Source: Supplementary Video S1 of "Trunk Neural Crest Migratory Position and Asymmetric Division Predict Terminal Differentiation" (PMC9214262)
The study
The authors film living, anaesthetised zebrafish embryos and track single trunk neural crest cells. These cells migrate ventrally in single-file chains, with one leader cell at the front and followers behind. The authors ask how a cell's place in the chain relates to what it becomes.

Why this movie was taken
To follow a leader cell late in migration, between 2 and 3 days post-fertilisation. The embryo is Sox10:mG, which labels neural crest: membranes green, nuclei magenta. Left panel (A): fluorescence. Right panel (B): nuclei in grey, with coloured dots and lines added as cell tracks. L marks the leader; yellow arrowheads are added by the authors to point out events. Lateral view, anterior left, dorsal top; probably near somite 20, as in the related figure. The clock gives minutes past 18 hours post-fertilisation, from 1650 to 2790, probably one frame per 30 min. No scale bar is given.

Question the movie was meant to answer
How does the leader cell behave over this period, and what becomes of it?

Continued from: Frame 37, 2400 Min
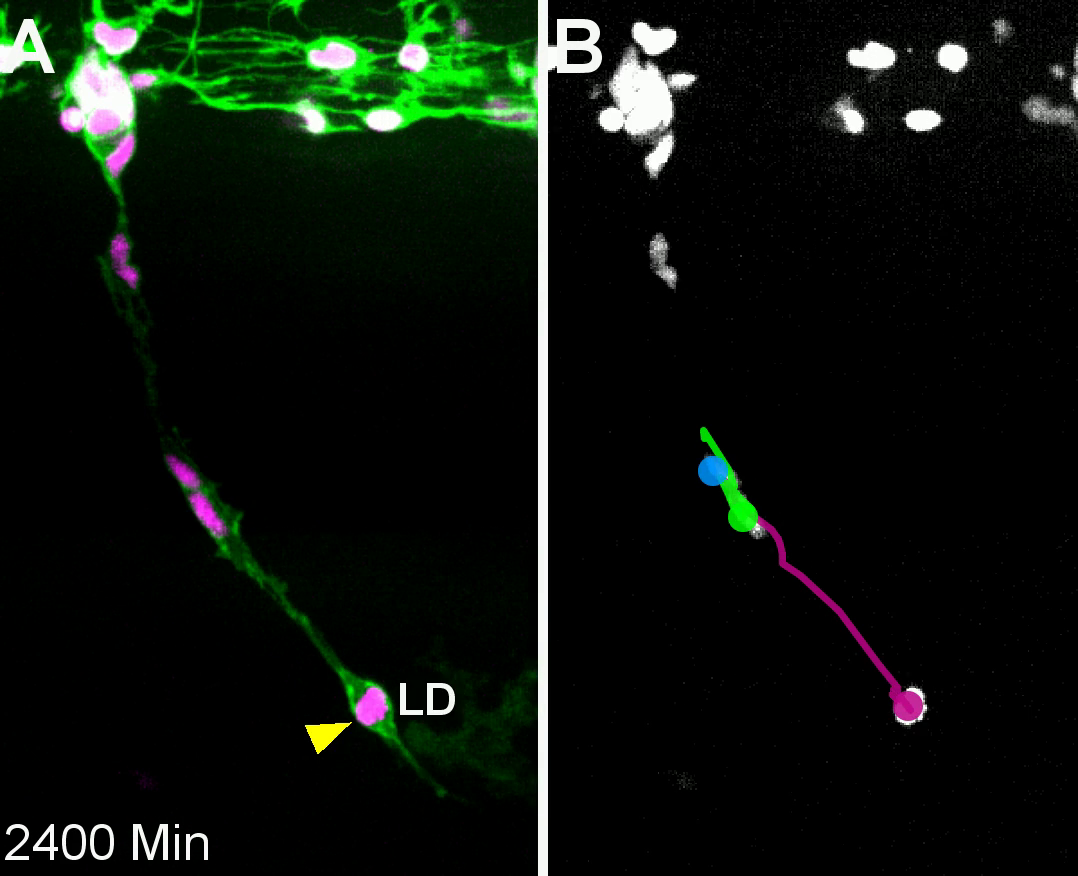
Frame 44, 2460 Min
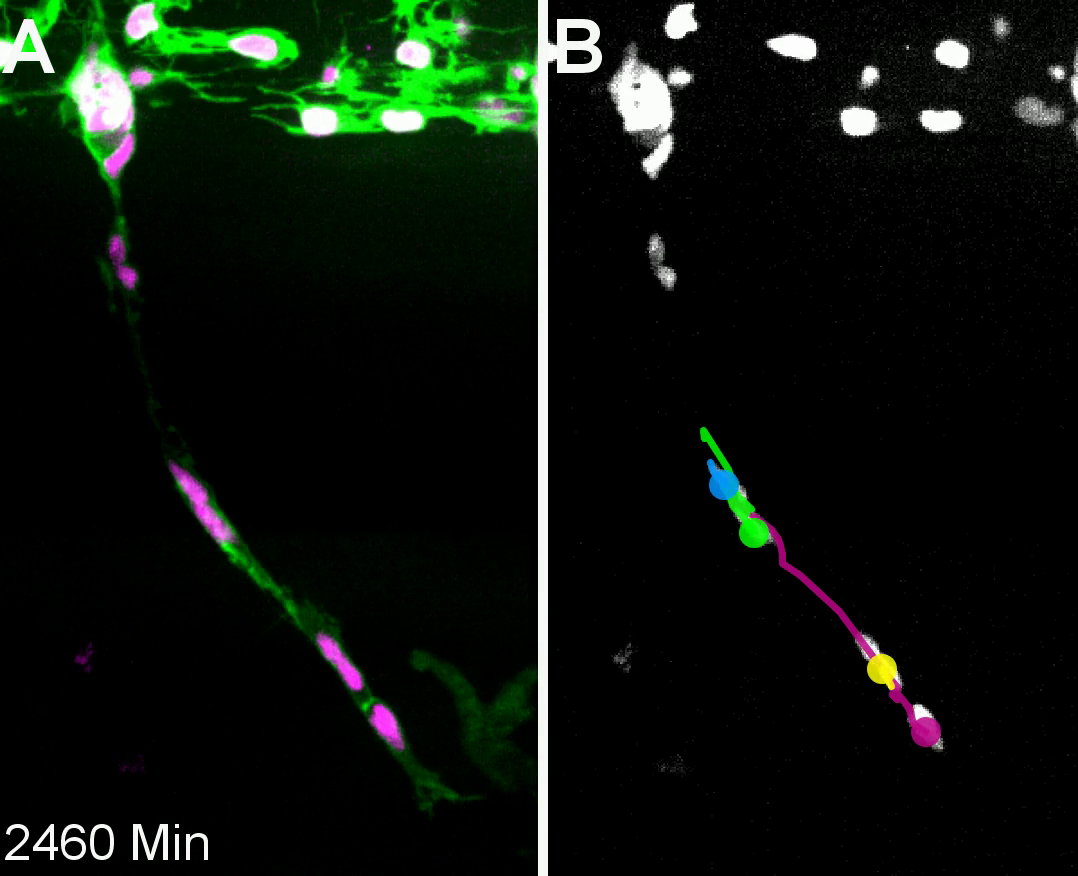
The leader lineage completes a second round of division: LD divides, confirming that its rounding was mitotic entry. By 2430 min two compact nuclei lie in file, so the division axis again follows the path. The daughters' scalloped membranes resemble the cortical blebbing common in late cytokinesis. LD's ventral process has mostly withdrawn, leaving a faint distal trace, perhaps a retraction fibre that guides regrowth.

By 2460 min both nuclei have elongated and moved apart, with bright membrane between them at their contact or a residual midbody. Only the ventral daughter has rebuilt a branched front on the open side, repeating the asymmetry after the first division and favouring position as an influence on protrusion, though inheritance remains possible. The dim branched cell posterior to them draws in its own arms by 2460 min.

LP's daughters creep ventrally by 2430 min, and LD's dorsal daughter moves back toward them by 2460 min, so the four-cell chain closes up and stays connected. All four cells share a slender form, consistent with Schwann precursors but not proof of fate. The lower follower remains bilobed, without signs of mitosis.

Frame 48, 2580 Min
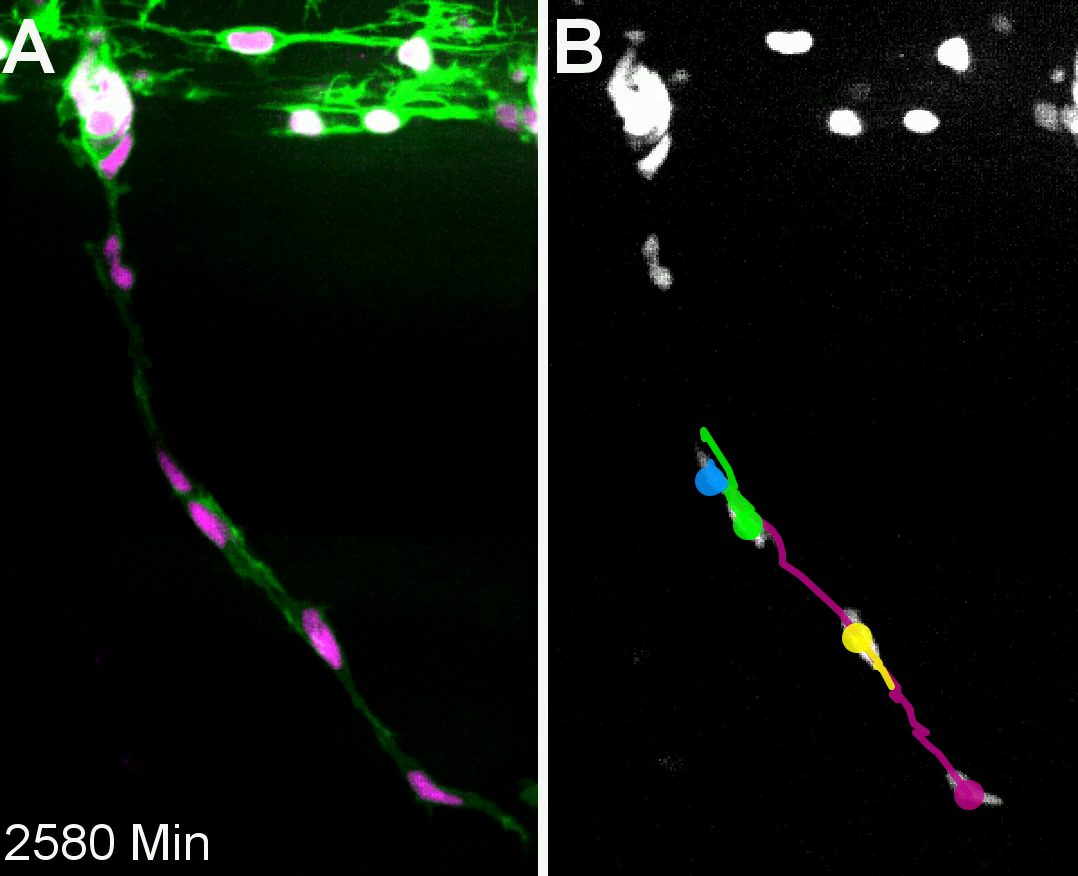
Position in the chain again separates sister behaviour: LD's ventral daughter takes over as leader, while its dorsal sister retreats toward LP's daughters. The new leader's nucleus barely moves by 2490 min, although its branched front is already reaching posteriorly. It then advances, with its largest step between 2550 and 2580 min, and ends bent along a process that has turned more posteriorly. Protrusion before nuclear displacement suggests that the front chooses the route and pulls the nucleus around the turn. A tissue boundary or nerve branch might guide this turn, but neither is labelled. The dim cell posterior to it rounds up and has almost left by 2550 min, just before the largest step, so vacated space is a further possibility if the two share a depth. The sisters stay joined by a thin, lengthening process.

LP's daughters hold their place, apart from a slight dorsal shift of the upper one that separates their nuclei. Side-by-side membrane strands below them suggest that processes from neighbouring cells overlap. The lower follower remains bilobed, but the link below it strengthens by 2580 min, probably as processes extend along the bridge. This spacing into a continuous cord fits Schwann precursors, yet the leader's continued migration leaves its own fate open.

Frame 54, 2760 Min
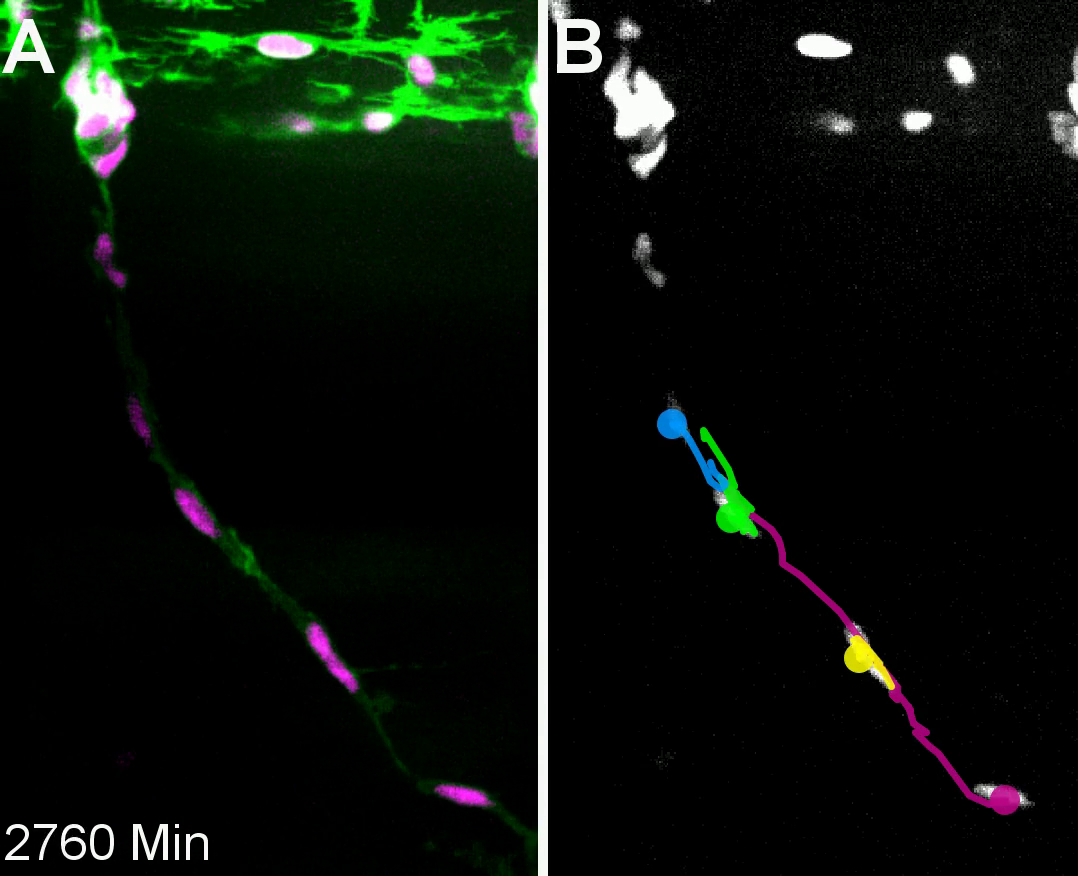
The chain spreads itself out, mainly through reverse movement of LP's dorsal daughter, while the leader slows. That daughter travels dorsally by more than one nuclear length by 2670 min, then holds. It partly fills the gap below the lower follower as its nucleus becomes thin and its nuclear signal falls to about 40% of its sister's, through greater depth, flattening or weaker reporter expression. Its sister stays near its earlier place, so the extra cells produced by division are redistributed along the cord. Contact repulsion between sisters or affinity for an underlying nerve could drive this; spacing without losing the file suits Schwann precursors, still without marker proof.

The leader's nucleus rounds the turn and lies nearly along the body axis by 2640 min. After 2670 min it makes little net progress, though its process runs beyond the field, so the tip's activity cannot be judged. LD's dorsal daughter stops retreating: its nucleus lengthens and slips slightly ventrally, and a fine posterior side process appears at 2670 min and is long by 2700 min, so followers can still explore. From 2700 min the bridge between the lower follower's two nuclear lobes thins progressively.

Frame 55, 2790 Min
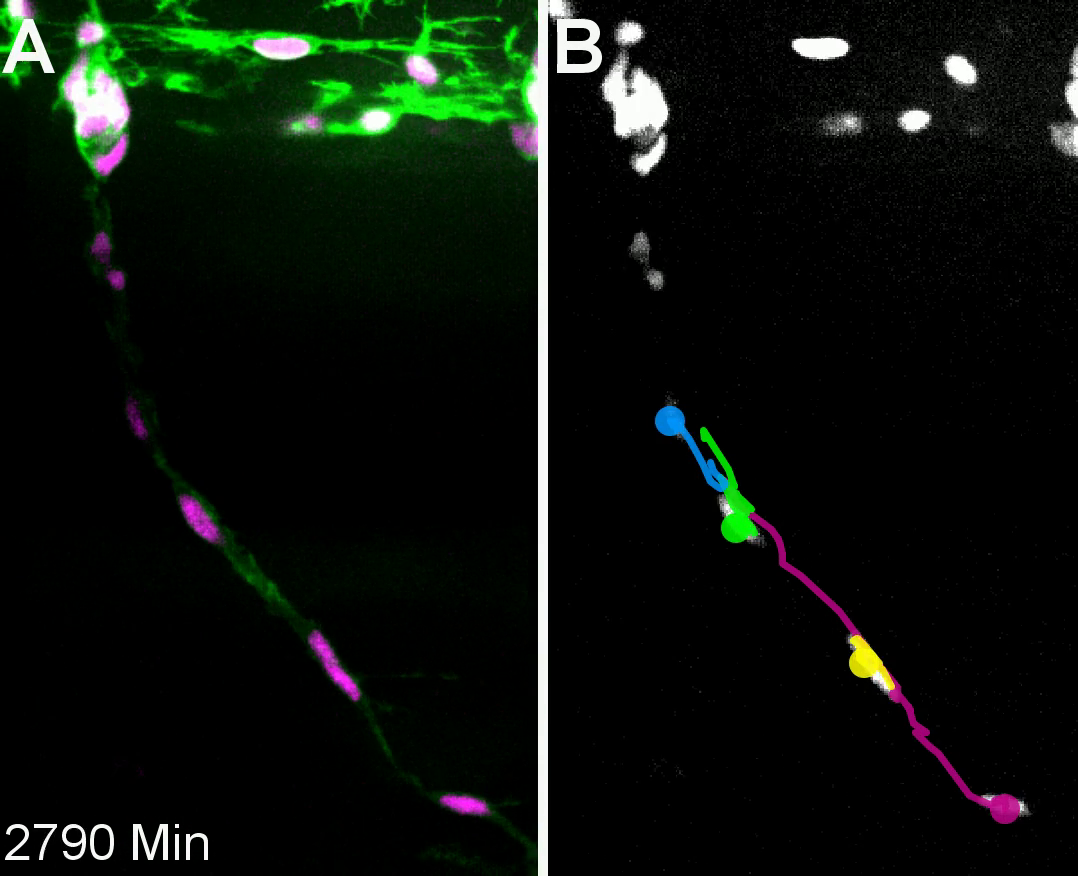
The leader's lineage ends this interval nearly stationary, as a connected cord and not a travelling group. The lower three nuclei slip ventrally by only a fraction of a nuclear length, while LP's dorsal daughter holds place; tissue growth could account for so small a shift. The leader makes no clear posterior advance, but a fine second process near its nucleus suggests it is still exploring. Parallel membrane strands remain between LP's ventral daughter and LD's dorsal daughter, consistent with overlapping processes along a shared path.

The lower follower's two nuclear lobes now look separate. The bridge has thinned gradually and no condensed plate preceded it, so a stretched or out-of-focus bridge is likelier than mitosis, but early nuclear fragmentation is possible.

Over the movie, the leader gave rise to four cells through two rounds of division along the chain. One stayed in front and three spread behind it. The slender, linked form of the rear three suits Schwann precursors. The front cell is less clear: leaders in younger trunk chains are enriched for phox2bb transcripts (PMC9129880), a gene associated with autonomic neurons, so a sympathetic fate is possible. Without a nerve or fate marker here, all four identities remain inferences.

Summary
Trunk neural crest cells migrate as a chain whose front cell explores while membrane bridges link it to the cells behind. At 1650 min the leader was rounded, and by 1680 min it had divided along the path into LD (front) and LP (behind). The follower divided at about the same time; one of its daughters was later drawn to the probable dorsal root ganglion and the other stayed below.

LD and LP moved together in a short burst at 1710–1740 min, then nearly stopped. LD extended a dominant process and pulled its nucleus after it from 1950 to 2070 min, leaving LP behind on a thinning link. Both stalled by 2100–2280 min, while the sisters rebuilt their contact by about 2160 min. LP reached metaphase at 2310 min and had divided by 2340 min. LD pushed forward once more until 2370 min, rounded at 2400 min and had divided by 2430 min.

LD's ventral daughter rebuilt a front, advanced mainly at 2550–2580 min, and turned posteriorly by 2640 min. LP's dorsal daughter moved back dorsally by 2670 min. At 2790 min four elongated cells formed a nearly stationary, linked cord.

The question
The movie answers the question partly. It answers the behaviour clearly: the leader divides (1650–1680 min), its front daughter leads in bursts of advance (1710–1740 and 1950–2070 min), both daughters divide again (2310–2340 and 2400–2430 min), and one granddaughter stays in front (2460–2790 min) while three lie behind.

It does not establish fate. LP's spaced, slender daughters suit Schwann cell precursors. The most ventral cell has turned along the axis and could equally be a sympathetic precursor; leaders in younger chains are enriched for phox2bb (PMC9129880), a gene associated with autonomic neurons. No nerve, aorta or fate marker is shown, and none of the four visibly differentiates by 2790 min.

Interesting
1. *Leading passes to the free-side daughter.* After both leader divisions (1680–1710, 2430–2460 min), only the ventral daughter led onward. It is seen twice here, but in younger zebrafish trunk chains the front daughter became the leader in 16 of 19 divisions (PMC4893160). Position may restrain the sister, or a determinant may be inherited; the cause is uncertain. Followers there could not replace an ablated leader, so ablating the ventral daughter just after division would show whether a leader's own sister can, and imaging Notch activity could look for inherited differences.

2. *LD stalls as its link to LP thins.* At 2070–2100 min LD slowed and grew a process back toward LP. Isolated leaders behave similarly in younger chains, resuming once contact returns (PMC4893160). Here contact was back by about 2160 min, yet LD did not advance before 2310 min, so lost contact cannot be the whole explanation. Cutting the link while LD is moving would test it.

3. *A granddaughter reverses.* LP's dorsal daughter travelled dorsally by more than one nuclear length (2580–2670 min), partly filling a gap in the cord. Repulsion or nerve-guided spacing could explain this. The movement is certain, its purpose a guess. Co-labelling motor axons and ablating the nerve or the sister would separate the two.

4. *A follower nucleus stays bilobed.* It was bilobed from about 2220 min and looked like two lobes by 2790 min, without visible condensation. Followers in another movie of this study also show lobed nuclei on this path, so deformation seems likelier than death, with low confidence. High-resolution imaging with lamin and caspase reporters would test this.

